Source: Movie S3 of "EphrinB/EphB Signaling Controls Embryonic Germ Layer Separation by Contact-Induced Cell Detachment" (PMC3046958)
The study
The authors combine pieces of Xenopus (frog) gastrula tissue in a dish, placing mesoderm explants on ectodermal blastocoel roof (BCR) to rebuild the ectoderm-mesoderm boundary. They film live cells there and test what ephrinB ligands and EphB receptors do at the boundary.

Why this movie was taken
It is the control for films in which ephrinB or EphB is knocked down with morpholinos (MO). The mesoderm was injected with a control MO; the BCR is wild type. Single panel, live confocal (probably spinning disc, 40x oil objective). Red: mCherry, outlining membranes of mesoderm cells (upper part). Green: membrane GFP, outlining BCR cells (lower part). The file has 16 frames and opens with a text card; arrows or arrowheads may be drawn on some frames. No clock or scale bar is visible in the frames supplied. The interval is not stated for this movie; related figure panels used 5 min per frame, so timing is unsure.

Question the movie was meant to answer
How do control mesoderm cells and BCR cells behave towards each other where the two tissues meet, over time?

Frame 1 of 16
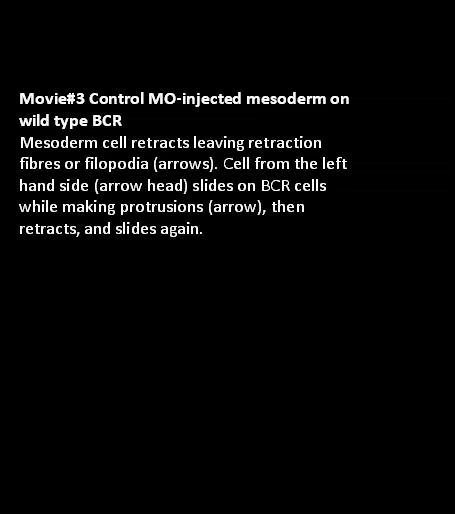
In the Xenopus gastrula, involuting mesoderm crawls over the inner face of the blastocoel roof, the ectodermal layer it uses as a substrate. The two tissues must adhere well enough for mesoderm cells to gain traction, yet their cells must not mix. Both express cadherins, so a difference in adhesion alone may not keep them apart. Ephrins and Eph receptors offer another means: in other systems, when a ligand on one cell binds a receptor on its neighbour, signalling through Rho GTPases can drive actomyosin contraction and loosen the contact. Repulsion at a boundary would then probably be intermittent, with cells attaching, pulling away, and attaching again once the signal fades.

The explant rebuilds this interface, with mCherry outlining mesoderm membranes and membrane GFP outlining BCR cells. Because the mesoderm carries only a control morpholino, its ephrinB and EphB should be intact, giving the baseline against which the knockdowns are judged.

No cells are visible yet, so the state of the boundary is unknown. The opening card gives the authors' reading: a mesoderm cell retracts leaving retraction fibres or filopodia, and another slides over BCR cells, retracts and slides again. Those fibres would suggest that some adhesions persist while the cell body withdraws; the coming frames must test this.

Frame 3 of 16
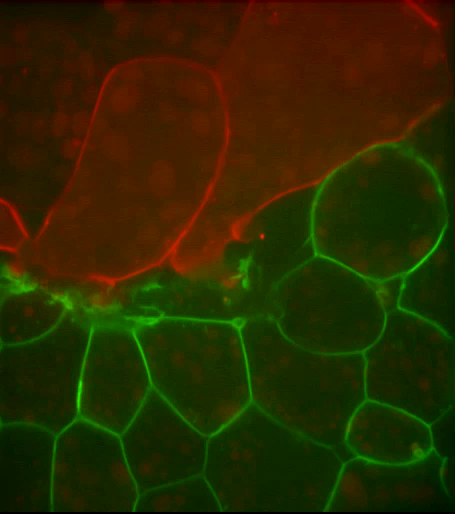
The two tissues sit side by side without mixing: every mCherry-outlined mesoderm cell lies on one side and every GFP-outlined BCR cell on the other. Attachment between them varies along the boundary. One mesoderm cell is pressed along a rounded BCR cell, their membranes following the same curve, whereas farther along the same cell's edge a dark gap separates it from the BCR. Deeper BCR cells meet along straight, shared junctions, so their cohesion looks more continuous than contact across the boundary.

Both tissues appear to be probing the interface. The elongated mesoderm cell has a small pointed process at its base, its neighbour has blunt processes beside the gap, and ragged BCR membrane reaches toward them, probably as lamelliform protrusions. Such patchiness fits contacts being made and broken, but incomplete attachment of the explant could look the same. With only one view of the cells so far, neither retraction nor sliding can yet be judged.

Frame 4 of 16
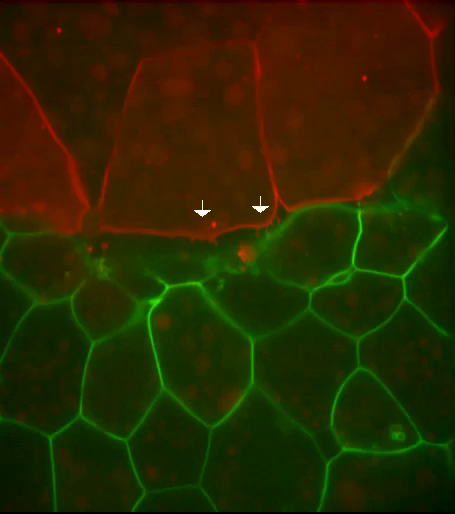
The central mesoderm cell has pulled back from the BCR, the first evidence here that attachment is reversible. Its rounded base with the pointed process has become a broad, nearly straight edge farther from the deep BCR cells, whose junctions have barely moved, so drift of the whole explant is unlikely. Short spikes remain along that edge near the arrows, with small mCherry-positive fragments in front of it. These look like retraction fibres and shed membrane, probably from adhesions that held or tore while actomyosin contracted; the spikes could also be new filopodia.

Separation is local. The neighbouring mesoderm cell now meets the BCR along a continuous edge where a gap lay before, and the rounded BCR cell is no longer recognisable, through rearrangement or a change of focal plane. One contact lost while another forms favours dynamic attachment over an explant that merely attached poorly. Ephrin–Eph repulsion fits this, but nothing here reports the signal, and the tissues remain unmixed.

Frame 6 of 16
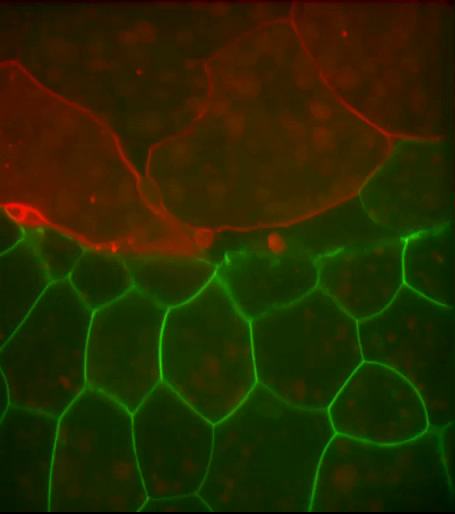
The mesoderm cell beside the central one is sliding over the BCR, and it does so after letting go first. Its base briefly lifted into a sharp edge with a gap beneath. It then lowered a tapering foot that now spans several BCR cells and pushes under its neighbour. This is probably actin-driven protrusion pulling on new, likely cadherin-based, adhesions, with the bright fold at the opposite end perhaps being slack membrane.

BCR cells extended ragged GFP-positive lamellae into the gap, and these are no longer visible where the foot has arrived. They may have withdrawn or been covered, though a focal shift could also hide them.

The central cell's base stays detached and has become smoothly curved, with an mCherry-positive body left in the gap. The cell has also spread sideways into the place its other neighbour gave up, so that neighbour's contact with the BCR there was short-lived. The central cell's far flank now abuts a rounded GFP-labelled cell that stands up between the mesoderm cells. Contacts thus switch cell by cell, as intermittent repulsion predicts, and the boundary bends around the GFP-labelled cell without visible mixing.

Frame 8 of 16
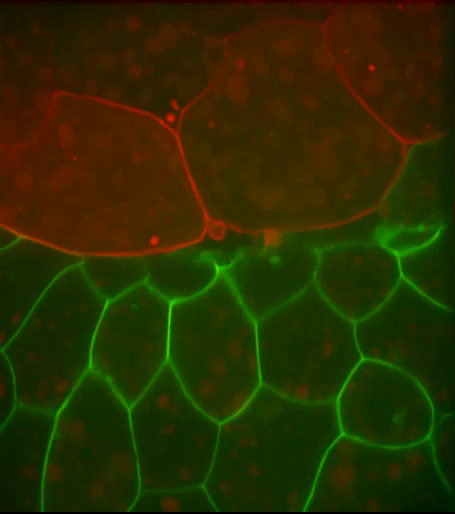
The sliding mesoderm cell has drawn its front back slightly while bringing its body up behind, a small retraction after the first slide. The foot became blunt, and its tip rose and withdrew over the BCR by a small fraction of its preceding advance. Its rear corner meanwhile shifted toward the central cell, so the cell shortened from both ends, as expected if actomyosin contracts against adhesion that is weakening at the front. The bright basal fold smoothed out, consistent with slack membrane being used up. The body then settled lower behind the tip, leaving a rounded front over a narrow gap where GFP-positive protrusions are visible again.

Meanwhile, the two mesoderm cells have closed the opening between them into one long, straight junction. This contact within the tissue lengthens as contact across the boundary shrinks at the front, which would fit repulsion acting selectively between tissues, although neither ephrin signalling nor tension is measured.

The central cell's base remains separated, but its flank still abuts a GFP-labelled cell, so its detachment is only local. Nearby BCR lamella has folded into a thick, ruffle-like loop. The tissues still do not mix.

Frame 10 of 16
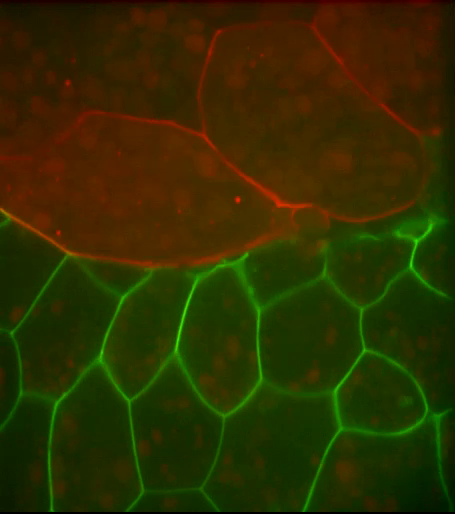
The mesoderm cell beside the central one has begun a second slide, so its retraction was small and brief. It first sent a ragged, low protrusion over the BCR, then brought its body forward until a tapered front wedged beneath the central cell. Its rear corner followed, as expected if actin-driven protrusion is followed by actomyosin contraction. A rounded mCherry-positive body had stayed beside this front since the first slide, and a larger, dimmer one now lies ahead of the tip. It could be shed membrane or a protrusion cut in cross-section; a bleb is less likely, because single mesoderm cells, unlike ectoderm cells, do not characteristically bleb (PMC5537356).

BCR protrusions that stood in the gap now lie flat along the mesoderm cell, so contact has been rebuilt. BCR junctions nearest the boundary lean in the direction of sliding while deeper ones barely move. Adhesion may be dragging them, though BCR cells could be moving themselves.

The central cell briefly spread over its far flank, almost covering the GFP-labelled cell there and reaching the BCR ruffle, then rounded away. The mesoderm cells keep their shared junction, now tilted. Sliding, release and renewed sliding fit intermittent repulsion, and no cell has entered the BCR.

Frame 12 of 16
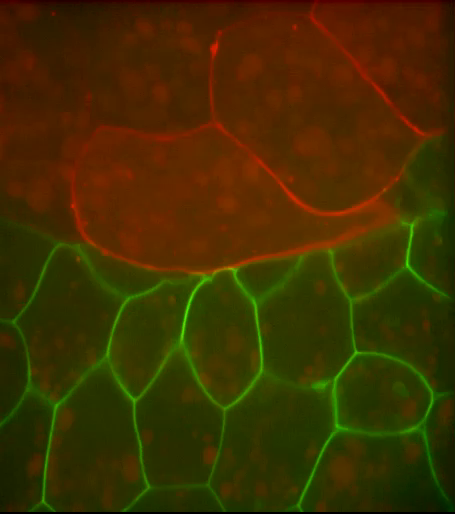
The mesoderm cell beside the central one has continued its second slide, but in steps. Its front first stalled as a blunt, notched edge, the rounded profile at its tip disappearing and mCherry-positive fragments lying ahead in the gap. It then thrust a long tapered foot beneath the central cell, almost to the BCR cell at the far flank. Its rear, previously flat on the BCR, has rounded up and let go there. Front extension with rear release is true crawling, probably actin-driven protrusion followed by actomyosin contraction.

The foot travelled much farther than the BCR junctions beneath it, so the cell is moving over its substrate and any dragging of the BCR is weak. One BCR cell has wedged its edge up between two neighbours to reach the boundary, unless focus shifted.

The central cell's free base has become a smooth, rounded junction with the slider, which now separates that base from the BCR. Its far flank still meets a GFP-labelled cell, which is broadly exposed again, so the central cell has not lost every contact across the boundary. The tissues remain unmixed.

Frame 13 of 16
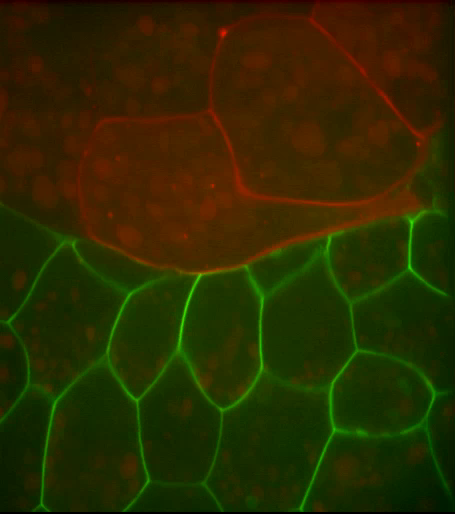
The sliding mesoderm cell is still extending its foot while its body stays largely behind. The tip has advanced past the next BCR junction and partly filled the pocket at the central cell's far flank, whereas the rear edge has barely followed. The front half has thinned into a long wedge, so the cell is stretching, probably through actin-driven protrusion ahead of the next contraction. Its rear base lies flatter on the BCR again, making the rear release noted earlier look temporary.

The central cell's rounded base has flattened along the foot, with a corner bulging over the thinned part. This suggests that it yields to, and fills space left by, the slider through their shared adhesion.

The wedged BCR cell has widened its boundary edge, while another BCR cell nearby has apparently been squeezed out, unless focus shifted. Because neighbouring BCR junctions moved unequally, local rearrangement fits better than simple dragging. Contact with the slider is now nearly continuous, without mixing.

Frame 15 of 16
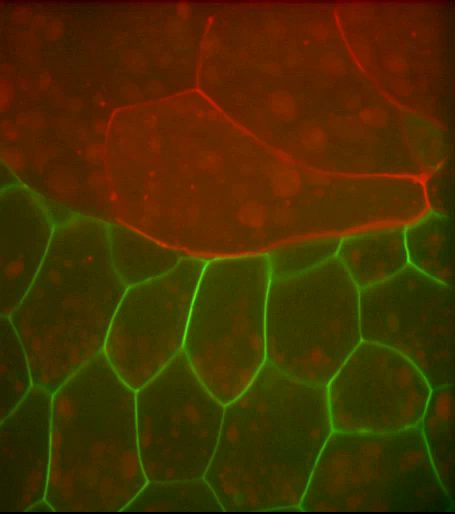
The sliding mesoderm cell is now bringing its body up behind the foot, the step expected after the stretch. Its rear edge has moved forward over the BCR while the tip has gained little, and the thin wedge has filled out with yolk-bearing cytoplasm, first behind the tip and then at the tip, which is now a blunt front. Rear actomyosin contraction probably drives this flow against a front held by adhesion.

The central cell yields: its bulging corner is gone, its base has risen over the thickened foot, and the shared junction runs long and smooth, without visible loss of mesoderm cohesion.

Ahead of the front, the GFP-labelled cell at the central cell's flank still reached down to the BCR while the tip approached. It is now a smaller, rounded profile cut off from the BCR in this plane, and mCherry-tinged cytoplasm borders the front where the pocket lay. The slider has probably met another mesoderm cell there, closing the way between them.

BCR cells adjust locally. The wedged cell widens its boundary edge again, the cell beneath the tip narrows, and another takes up boundary vacated by the rear. No gap has opened, so repulsion is not evident here. The main boundary holds, apart from the isolated GFP-positive profile.

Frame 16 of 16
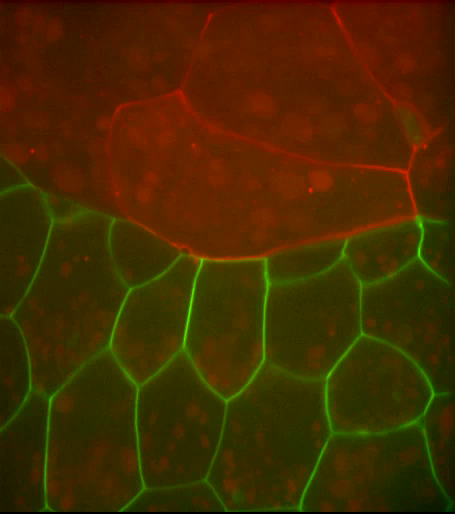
The sliding mesoderm cell has stopped advancing and is shortening, with its front pulled back slightly while its rear creeps forward. Only its front half has deepened, rising against the central cell, whose junction has sunk a little farther back. The blunt front is now a slightly taller, straighter edge, as actomyosin contraction against a stalled front might produce. This is not clearly a repulsive retraction: its base stays on the BCR, with no gap or retraction fibres.

Yolky, mCherry-tinged cytoplasm still borders the front and now extends farther along it, so the cell that probably arrived there is another mesoderm cell and may be what halts the slide. The BCR cell beneath the tip has widened forward as the tip withdrew, reversing its earlier narrowing, while deeper junctions barely moved.

The isolated GFP-positive profile has been squeezed smaller between mesoderm cells. It is the visible remainder of the GFP-labelled cell that long stood at the central cell's flank, so it was probably surrounded by moving mesoderm or is leaving the plane, rather than newly invading. Otherwise the boundary holds to the end, despite repeated attachment, release and sliding; only the knockdowns can tell whether ephrinB–EphB signalling causes it.

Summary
Mesoderm needs adhesion to crawl over the BCR, yet the two tissues must stay separate. Here, contact across the boundary was made and broken cell by cell, while junctions within each tissue mostly persisted. Frame times are unstated; at 5 min per frame, frames 3–16 would span about 65 min.

By frame 4 the central mesoderm cell had pulled back, leaving short spikes and membrane fragments. By frame 6 its neighbour had let go, reattached and slid over the BCR; its front then drew back slightly by frame 8. It slid again by frame 10 and had pushed a long foot beneath the central cell by frame 13. Its body then caught up, and by frame 15 its front probably met another mesoderm cell, after which it shortened slightly (frame 16). Actin-driven protrusion followed by actomyosin contraction probably powers this cycle. Intermittent ephrin–Eph repulsion could drive the releases, but no signal was measured. BCR cells protruded into gaps and rearranged locally.

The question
Control mesoderm cells attach to BCR cells, detach and reattach, and can crawl across them without entering the BCR. Retraction is supported by frames 3–4, and the slide, small retraction and second slide by frames 6, 8 and 10. Frames 12–16 show further sliding with almost continuous contact and no clear repulsive retraction, so detachment is not constant. BCR cells send protrusions into gaps and flatten against mesoderm where contact returns. Isolated ectoderm and mesoderm cells likewise cycle between attachment and detachment, while contacts within a tissue stay stable (PMC4172438).

The movie answers the question partly. The behaviours are visible, but they come from two main cells in one field, with uncertain timing and possible focal shifts. It cannot show that ephrinB–EphB signalling causes them; that requires the knockdowns. In the companion ephrinB2-knockdown movie, contact across the boundary looked continuous in every frame examined, which fits such a role.

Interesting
1. The slider inserts beneath the central cell and takes over its place on the BCR (frames 10–16), while their shared junction persists. Mesoderm cells may exchange substrate contact without losing cohesion. I am confident of the insertion in this plane, but not of its generality. Three-dimensional tracking with labelled cadherin could test this.

2. BCR cells at the boundary change neighbours, and one wedges in and widens its edge (frames 12–15). The ragged interface of frame 4 is smoother by frame 16. Mesoderm contact or traction may organise the BCR edge; confidence is moderate, because focus could contribute. Volume imaging of BCR with and without mesoderm, plus myosin reporters or laser cuts, could test this.

3. A GFP-labelled cell stands at the mesoderm's flank from about frame 4, is almost covered by the central cell at frame 9, reappears, and is cut off from the BCR by frame 15 and squeezed smaller at frame 16. Mesoderm cells that meet may enclose a BCR cell even while the main boundary holds. I am confident of the sequence in this plane, but not that the cell is isolated in depth. Z-stacks could show this. The mCherry-positive fragments in the gap (frame 4) could separately be membrane torn off at contacts, as ephrinB1-dependent trogocytosis helps trailing edges detach in Xenopus gastrula endoderm (PMC6781437); confidence is low, and tagged ephrinB or EphB with endocytosis inhibitors could test it.

